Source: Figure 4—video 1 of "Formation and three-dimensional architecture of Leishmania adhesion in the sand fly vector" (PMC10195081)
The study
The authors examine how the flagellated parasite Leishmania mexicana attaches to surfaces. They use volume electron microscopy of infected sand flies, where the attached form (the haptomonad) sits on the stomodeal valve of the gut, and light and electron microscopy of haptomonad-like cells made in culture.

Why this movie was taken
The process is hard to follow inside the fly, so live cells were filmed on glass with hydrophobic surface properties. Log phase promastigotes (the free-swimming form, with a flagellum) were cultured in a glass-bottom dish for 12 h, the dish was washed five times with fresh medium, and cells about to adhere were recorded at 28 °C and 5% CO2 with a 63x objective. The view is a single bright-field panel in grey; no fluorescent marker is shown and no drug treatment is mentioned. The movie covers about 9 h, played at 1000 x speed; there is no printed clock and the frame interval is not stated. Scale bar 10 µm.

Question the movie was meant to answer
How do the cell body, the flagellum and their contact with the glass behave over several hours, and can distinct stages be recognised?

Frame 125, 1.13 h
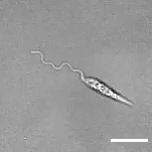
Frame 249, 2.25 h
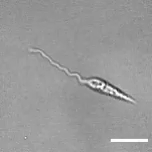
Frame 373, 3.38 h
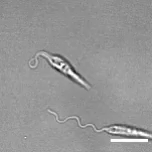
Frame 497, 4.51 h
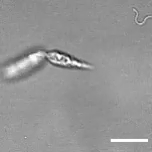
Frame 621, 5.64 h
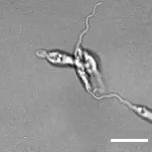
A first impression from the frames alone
The holdfast ends up on the same patch of glass that the distal flagellum gripped hours earlier. After one early slip near 0.3 h, the spot on the glass stays within about 1 µm through point tethering, haul-in, looping, stub and pad. The part of the flagellum over it changes: first 1–2 µm behind the tip, then about 5 µm behind, and finally the base. The site is therefore more conserved on the substrate than along the flagellum. Inference: either one adhesive complex stays put while flagellar membrane and axoneme move past it, or the first contact leaves adhesive material on the glass that the base later uses. The second reading (a deposited footprint) is not considered in the background.

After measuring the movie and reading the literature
Parasite settles where its flagellum first gripped
In one filmed Leishmania cell the final anchor lies within about a micrometre of the glass that the far part of its flagellum gripped hours earlier, in line with its discoverers' description of a fixed grip to which the body is brought.

No test of mechanism is possible in these movies: they carry no plaque, membrane or axoneme marker and no stain of the glass. What can be checked is position, and in the one cell filmed through to a pad (1 of 1) the observation holds.

A beating flagellum held at one point blurs everywhere else when averaged. Medians show such a point for most of the first three hours. It shifts once, by about 2.5 µm near frame 21, then creeps less than 1 µm. The pad is centred 0.1-0.4 µm from the settled point and about 1 µm from the earlier tip contact. Dust barely moves.

The flagellar segment at the spot changes: about 1 µm from the tip until frame 135, then 4-5 µm from frame 141, while length stays 15-16 µm. That is a jump within minutes, not a smooth slide. From frame 311 the body is pulled in; tip arm, loop and base meet at the spot, and the tip arm vanishes near frame 350.

How continuous is the hold? From frame 135 to 347 the flagellum is within 0.54 µm of the spot in 107 of 107 stored frames. Before that, from frame 21, it is so in 52 of 57, and at frame 43 it is 1.27 µm away. Early release and return is therefore possible, and one unbroken adhesion from first contact is not shown.

Only one other opened movie has stable adhesion. Its cell loops at a held point for frames 80-312 and then leaves, but an earlier still point lay 3.0-3.6 µm off, so first grip and later site need not coincide. It never makes a pad.

The footprint idea gains no support. Nothing visible remains at the released contact or at the site left near frame 21, although a small speck is readily detected, and a detached fly haptomonad keeps its plaque. A thin protein film would escape bright field.

None of this is new. The source paper says that stage 3 cells are fixed to a point while the attachment region slides along the flagellum, and Figure 4A marks that point in this same movie. PMC11322530 then followed tagged KIAP proteins and reports the adhesion point fixed to the substrate while the body moves to it, and no exchange of KIAP1 after bleaching. That favours the first of the reader's two readings. What is left is an offset and a jump measured in one cell.

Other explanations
(1) Material left on the glass and reused by the base, about 3%. For: streamers are shed on glass; bright field cannot see thin protein films; the early misses (5 of 57 frames) leave room for release and return. Against: no visible residue after release in video 3 (contact-disc maximum 0.09, background SD 0.59; speck 15.8) or at the site left at f21 (0.46-0.75, SD 1.3-1.4); one detached fly haptomonad keeps the plaque on its tip (Fig 1-fig supp 2B). (2) Second contact: the base grips beside the retained distal contact, closing the loop, and they merge; about 25%, compatible with the best reading. For: tip arm, loop and base arm meet at the spot at f313-333; Fig 4D stage 3. (3) Invisible sticky defect in the glass, about 10%: nothing seen there before arrival (maximum 0.96, SD 1.53), but return after misses would fit it; chemistry untested. (4) Drift, splice or display artefact, under 1%.

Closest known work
Nearest after the source paper: PMC11322530 (opened), L. mexicana with tagged KIAP1-3 filmed through adhesion; the adhesion point stays fixed while the flagellum moves and the body comes to it, essentially the first reader's proposed test. It does not discuss a footprint in the passages read. PMC10195081 (opened; source): same movie, same claim in words. PMC13416946 (passages): KIAP4 spots at first adhesion points, later concentrated at points of stable adhesion. PMC11520290 (passages): Crithidia first adheres near the flagellum base. PMC5957336 (not opened). Left as new: only the measured offset and the timing of the jump in one cell.

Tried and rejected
Automatic fixed-point search in video 3 locked onto the body, then (body masked) onto the free tip; a fixed disc at a point chosen by eye with off-site controls was used instead. One control disc there, on the loop itself, reads 61-87%, so occupancy alone is weak in that movie. Wide-box dust tracking there was unreliable. Residue search: none, with a speck as positive control. Literature searches for a footprint found nothing on it.

